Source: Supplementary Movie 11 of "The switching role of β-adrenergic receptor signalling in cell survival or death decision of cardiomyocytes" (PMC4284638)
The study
The authors combine a mathematical model with experiments on cultured ventricular heart muscle cells isolated from adult male Sprague-Dawley rats, asking how β-adrenergic signalling affects cell fate. The cells are stimulated with isoproterenol (ISO), an agonist of β1 and β2 receptors.

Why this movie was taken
To test the role of ICER (inducible cAMP early repressor), a transcriptional repressor in the network. Two conditions are shown side by side: left, control siRNA (siControl) + 1 µM ISO; right, siRNA against ICER (siICER) + 1 µM ISO. The methods give ISO addition as 3 h after transfection. The images are greyscale, and no fluorescent marker is mentioned. Cells were imaged on an automated microscope for 12 h, one frame per hour (13 frames); the printed clock runs from 0:00 to 12:00. In its live-imaging assay the paper counts as surviving those cells that are rod-shaped with intact sarcomeric structure. No scale bar is visible in the frames supplied.

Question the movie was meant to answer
Does silencing ICER change the shape and survival of cardiomyocytes over 12 h in 1 µM ISO, compared with control siRNA?

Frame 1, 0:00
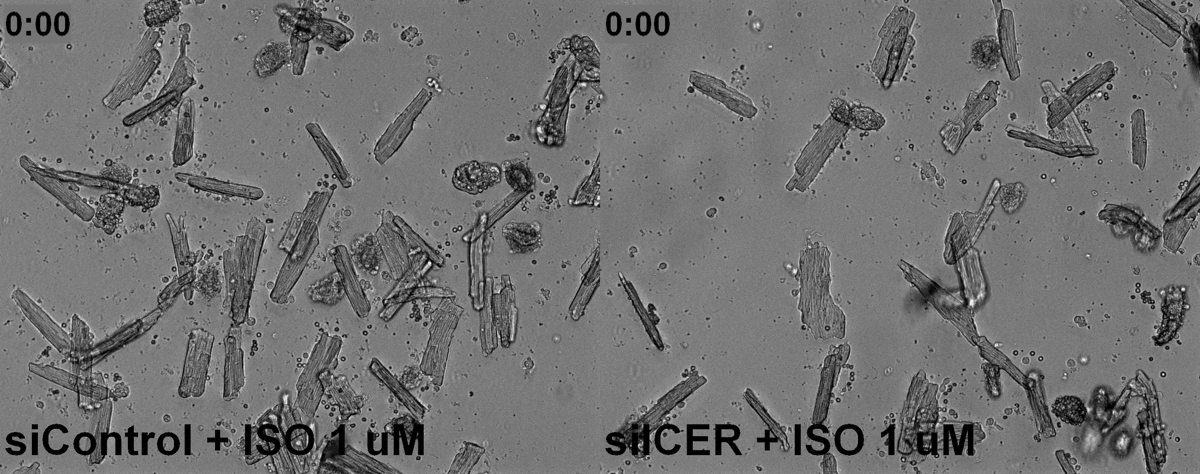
Adult ventricular myocytes are non-dividing contractile cells whose aligned myofibrils, anchored to membrane and cytoskeleton, hold them as rods. Normally β1 and β2 receptors raise cAMP through Gs, and PKA then increases calcium cycling and contraction, while β2 receptors can also couple to Gi and survival kinases. Sustained drive is known to be harmful: calcium and energy stress can make a rod hypercontract irreversibly into a short, granular body. cAMP also acts on transcription, since PKA activates CREB, which induces ICER. ICER in turn represses CRE-driven genes, and in other cardiomyocyte work these include the pro-survival gene Bcl-2. The experiment asks whether removing this brake changes how long rods last in ISO.

At the start, most myocytes in both conditions are still elongated, with blunt ends and lengthwise myofibrillar texture, so their contractile lattice is largely preserved. Each population also contains rounded or shrunken, coarsely granular cells, such as the dark ball near the bottom of the siICER close-up. These have already collapsed, probably from isolation and culture injury, and cannot be credited to later events. The siControl field is more crowded, so survival should be judged as the fraction of initial rods. With transfection only hours earlier, ICER knockdown is probably still developing.

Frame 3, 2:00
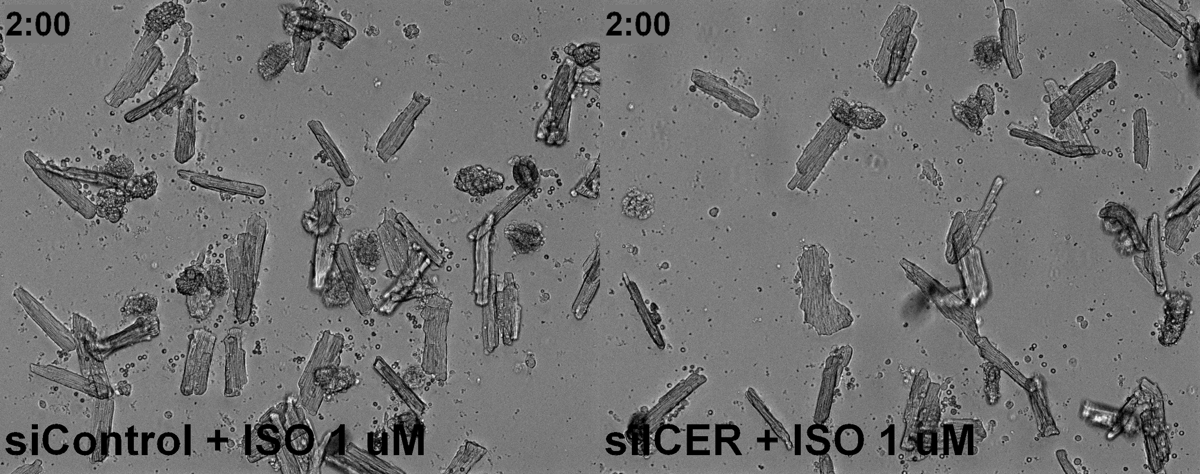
Some myocytes lose their contractile architecture within the first two hours in both conditions, and more of them in siControl, while most rods hold. In siControl, a forked slender cell left of centre and the cell lying across it give way within the first hour to a dark granular clump and a paler granular body. Over the same hour a ragged broad cell in the lower centre draws into a granular lump, and a thin curved cell beside the central V crumples. During the second hour, a rod that had reached toward the dark clump shortens and flares at its end. In siICER, I can follow one clear collapse: a broad rod in the upper field crumples within the first hour and stays that way. Such shortening fits hypercontracture, in which calcium overload or falling ATP locks myofilaments in contraction, but ISO and injury from isolation cannot be separated here.

Some changes are not deaths: in siICER the dark ball drifts and then leaves, and loose rods arrive beside a bent cell at right. Weakly attached cells therefore move, so survival needs tracking of individual rods. Losses this early probably reflect cells already damaged, and knockdown is probably incomplete, so the imbalance cannot yet be read as an ICER effect.

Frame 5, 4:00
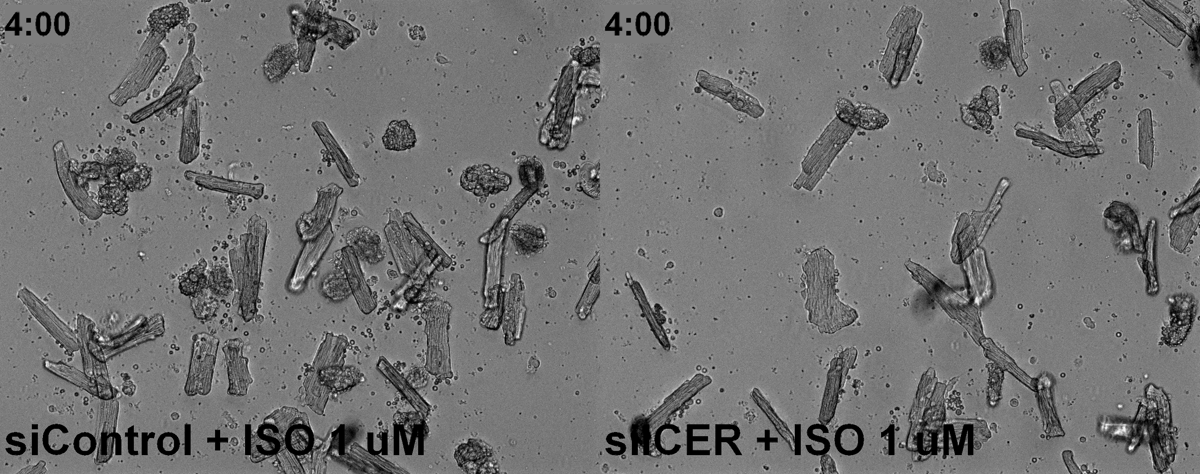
Myocytes in siControl keep failing while those in siICER hold. By 3:00, an isolated rod in the upper siControl field has become a compact granular ball, a rod at the lower-right edge has become a granular body, and a slender rod attached to the left-hand clump has crumpled to about half its length. By 4:00, one of the paired slender rods at right has shortened sharply. Most of these collapses fall between hourly frames while adjacent cells stay rod-shaped, so single cells seem to cross a threshold, which fits hypercontracture. One member of a side-by-side pair in the lower centre shortens only partly by 4:00, a sign that the process can also be slower. The intact rod that shared an end with the crumpled slender cell swings and bows toward the clump, probably dragged by its contracting neighbour.

In siICER, the attached rods I can follow keep their length and lengthwise texture; the round body seen only at 3:00 is probably a drifting dead cell. This hints that silencing ICER protects. ISO-induced ICER must be newly made, so siRNA could probably blunt its rise early, sparing survival genes such as Bcl-2. Still, the losses are few and siControl began with more rods, so chance or differing cell quality could explain the gap.

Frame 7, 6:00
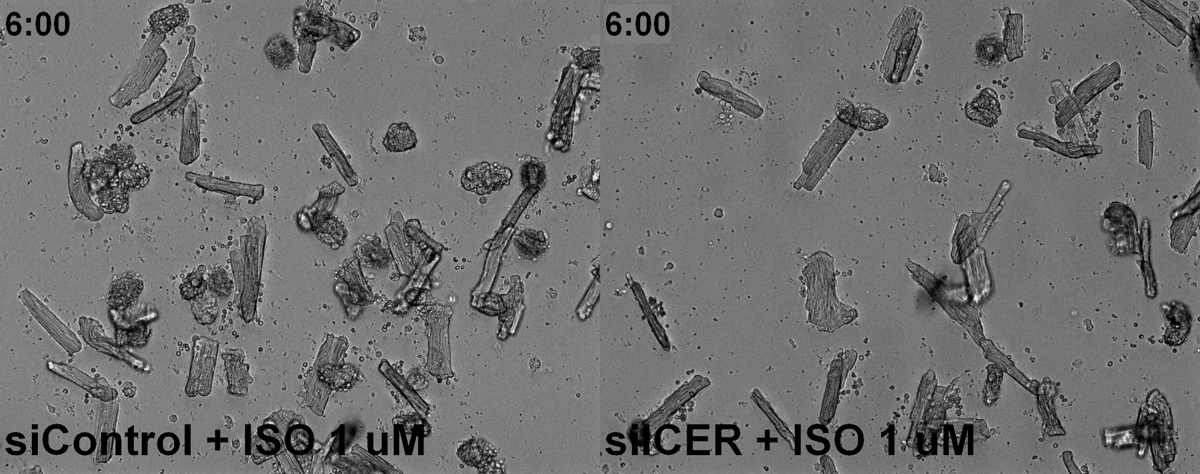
Collapse continues mainly among the siControl myocytes, widening the gap seen by 4:00. By 5:00, the overlapping dark rods of the crossed group at lower left have drawn into a dark, crumpled body, and the upright rod they crossed has swung aside and curled, its upper end fanned. A rod between the central round cells has started to shorten by 5:00, and by 6:00 it is a short, cross-wrinkled body. In the next hour, the lower of two overlapping central rods contracts into a granular ball, and a short rod of a side-by-side pair shortens further with a buckled edge, to roughly two-thirds of its starting length. These last cases show that some cells pass through partial shortening, so collapse is not always a single step. The round granular body that appears above the lower-left group at 6:00 is probably a drifting dead cell, since a similar one came and went there around 2:00.

siICER is not fully protected: an upper rod beside a round cell loses about a quarter of its length between 5:00 and 6:00 but keeps blunt ends, and the cell that crumpled early becomes more compact. Most other rods keep their form. This fits loss of ICER relieving repression of survival genes, though transcription is not visible here, and clustering in siControl may add mechanical or local stress.

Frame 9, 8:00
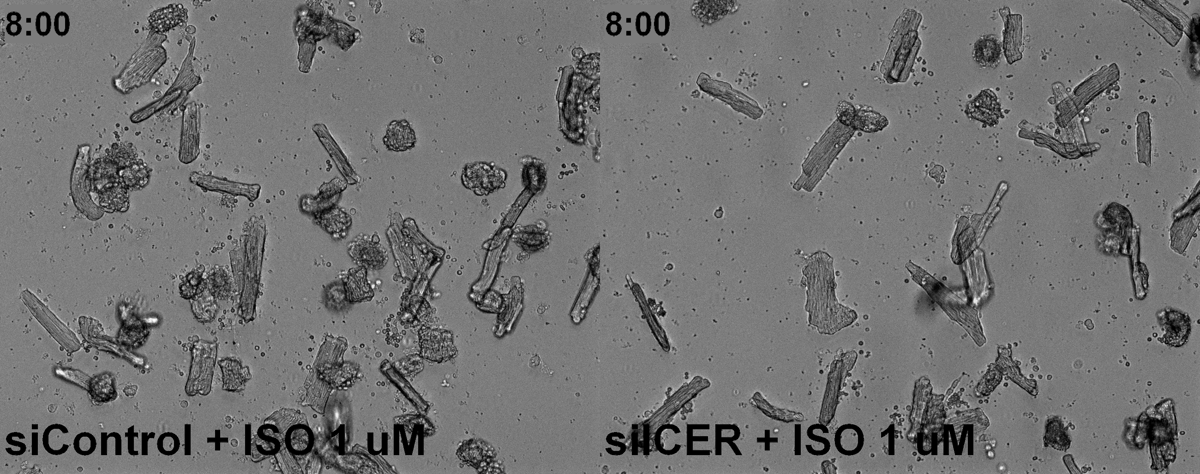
Myocytes now fail in both conditions, so silencing ICER does not abolish the collapse. In siControl, a long lower-right rod nearly halves its length between 6:00 and 7:00 while widening by about a third, becoming a cross-wrinkled block that is slightly shorter and more ragged by 8:00. Shortening along the myofibril axis with thickening fits hypercontracture, because the cell's contents are displaced sideways as its sarcomeres over-shorten. The broad rod at upper left loses about 30% of its visible length by 7:00, yet stays striated and rod-shaped; its free end lifts, which may account for part of this. The upper of the two overlapping central cells contracts, the rod between the central round cells becomes a smaller block, and the shortened member of the side-by-side pair becomes a granular block by 8:00. At lower left a dark ball replaces one crossed rod beside its partner.

In siICER, a short cell at the end of the lower-right chain becomes a compact dark body, its neighbour shortens and kinks, and a flat cell lying on the right-hand slender rod draws up into a granular knob while that rod itself shortens little. A slender separate rod at lower left bends and shortens by 8:00. Most other rods persist. Because siICER began with fewer rods, these losses weaken the earlier reading of a widening gap; any protection is partial, perhaps because other calcium or energy stress persists, or because knockdown varies between cells.

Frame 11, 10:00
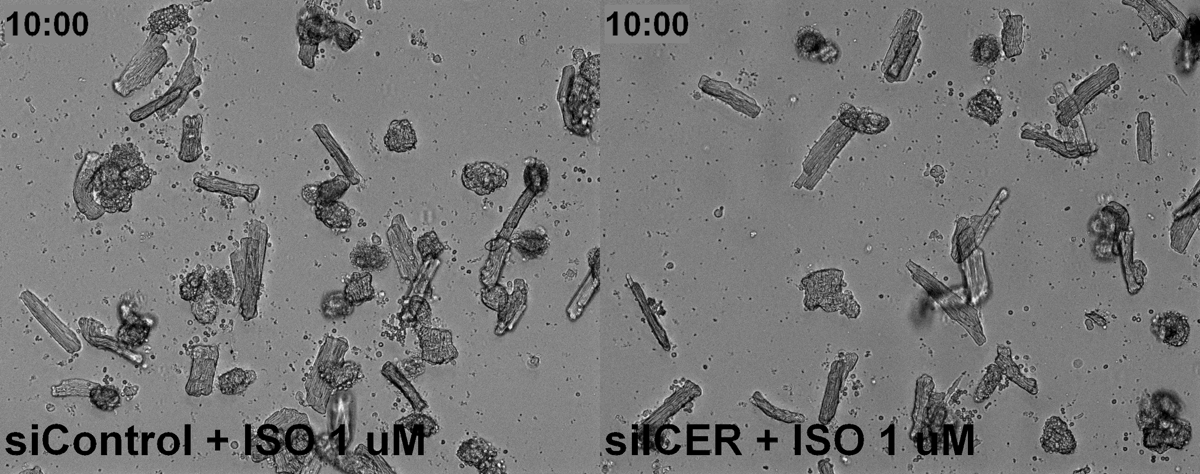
Myocytes keep crossing into contracture in both conditions, so silencing ICER still looks, at best, like partial protection. In siICER, the broad isolated cell near the middle shortens slightly by 9:00, then collapses by 10:00 into a squat, ragged, granular body less than half its original length. This cell had no touching neighbours, so crowding is not required. At the lower-right edge, a cell with an angular rod end is already a dark, rounded, granular mass by 9:00. By 10:00 the flat cell lying across the bottom cluster has contracted, and a rod in the upper-right corner has become a short, wrinkled block. The thick lower-left rod begins to shorten.

In siControl, an upper-left rod shortens stepwise but keeps its width and blunt ends, as expected if its myofibrils contract before the membrane and cytoskeleton give way. The broad rod above it, already shortened, keeps its striations and does not progress. A rod in the right-hand chain crumples by 9:00, and one arm of the central V becomes a granular clump by 10:00.

Several separate siICER rods remain intact. Losses over these two hours are similar in number despite siICER's smaller starting population, so this interval gives no added support for protection. Remaining calcium or energy stress, or variable knockdown, could explain this.

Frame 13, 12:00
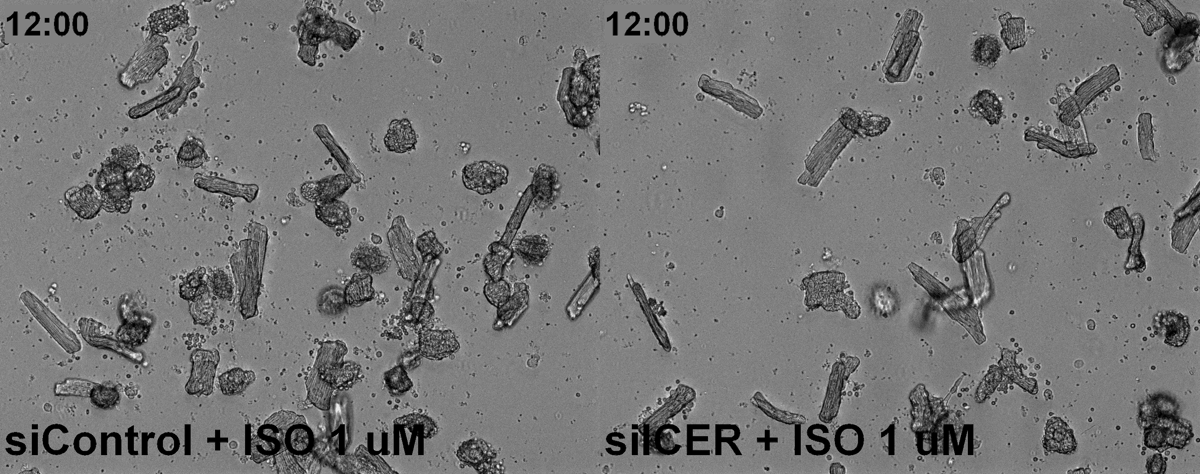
Myocytes are still crossing into contracture at the end of the assay, mostly between 10:00 and 11:00. In siControl, the curved rod against the upper-left cluster becomes a compact granular body within that hour, and a lower-right rod collapses into a small dark block. The upper-left rod that had been shortening stepwise is about half its starting length by 11:00, then becomes a wrinkled dome, which supports progressive myofilament shortening ending in structural failure. The broad rod above it, which had shortened by 7:00 and then held, shortens a little more by 12:00 but remains striated, so partial shortening need not lead to collapse within hours.

In siICER, the upright cell in the bottom cluster crumples by 11:00 and the lower-left rod shortens further. The upper rod beside a round cell, partly shortened since 6:00, contracts by 12:00 into a squat block under half its starting length. In the right-hand group, a granular block stands by 11:00 where a bent cell lay, and the slender rod beside it shortens. Most isolated rods keep their form. Rounded cells also leave or drift in, so the changing number of dead bodies is not a survival measure.

Rods survive in both populations. The movie is compatible with partial protection, probably through relief of ICER repression of genes such as Bcl-2, but a firm conclusion needs tracked survival fractions across replicate fields and confirmed knockdown.

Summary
Ventricular myocytes stay rod-shaped while aligned myofibrils, membrane and cytoskeleton hold together. β-adrenergic cAMP/PKA signalling raises calcium cycling and contraction, and through CREB induces ICER (ISO raises ICER-type repressors in mouse heart [PMC4729809]), which in other cardiomyocyte work represses survival genes such as Bcl-2.

At 0:00 most cells in both conditions are rods, alongside some already collapsed bodies. About four siControl cells and one siICER cell fail in the first hour. siControl losses continue to 6:00, including an isolated upper rod that becomes a granular ball by 3:00, while almost all siICER rods hold. From 6:00 to 12:00 both populations lose rods, including the broad, isolated siICER cell that collapses between 9:00 and 10:00; rods persist in both at 12:00. Shortening along the myofibrils with thickening, then granular collapse, fits hypercontracture, probably from calcium overload or falling ATP. Neither calcium, ATP nor gene expression is visible here.

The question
Partly. Silencing ICER appears to delay the loss of rod shape without abolishing it. Following rods by eye, about 11 of some 37 siControl rods are lost by 6:00 against one of about 25 in siICER. From 6:00 to 12:00 about nine are lost in each, a similar share of those remaining. By 12:00 roughly 45% of siControl and 60% of siICER rods remain. Overlapping cells make these counts approximate. The contrast is thus early, when knockdown should be least complete, so differing cell quality or crowding is a serious alternative. In the paper's metoprolol movie nearly all rods keep their outline for 12 h in 1 µM ISO, so ISO-treated cells need not fail at this rate. One crowded and one sparse field, with no ISO-free control or knockdown measurement, cannot establish the cause. Rod outline is only a proxy for sarcomere integrity and survival.

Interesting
Some rods shorten over hours before collapsing, and one shortens without collapsing. The siControl upper-left rod is shorter at 9:00 and a wrinkled dome by 12:00; the broad rod above it loses about 30% of its visible length by 7:00, yet is still striated at 12:00. Partial contracture may be a stage that can still be rescued. I am confident of the shortening, unsure about rescue. Image every few minutes with calcium and ATP sensors, and add a myosin inhibitor once shortening begins; such inhibitors limit hypercontracture in adult rat myocytes after ATP depletion [PMC12872633].

Some myocytes bend as well as shorten. A siControl rod beside the upper-left cluster bows from 3:00 to 5:00, as the slender cell sharing its end contracts, and collapses by 11:00. A separate lower-left siICER rod bends by 8:00 and persists at 12:00. Pulling by a contracting neighbour could explain the first; uneven myofibril contraction or attachment could explain the second. Confidence is low. Map sarcomere length and adhesions.

Adjacent rods in the same ISO meet different fates: of two side-by-side lower-central siControl rods, one becomes a granular block by 8:00 while the other only shortens, and the overlapping bundle just above them stays rod-shaped to 12:00. Cells may differ in isolation injury, receptor signalling or ICER level; in toxin-treated rat myocytes the time to hypercontracture varied more than twofold, attributed to cell state at isolation [PMC13705572]. The heterogeneity is clear, its source here unknown. Record cAMP and calcium live, then measure ICER and Bcl-2 per cell, comparing isolated with touching cells.

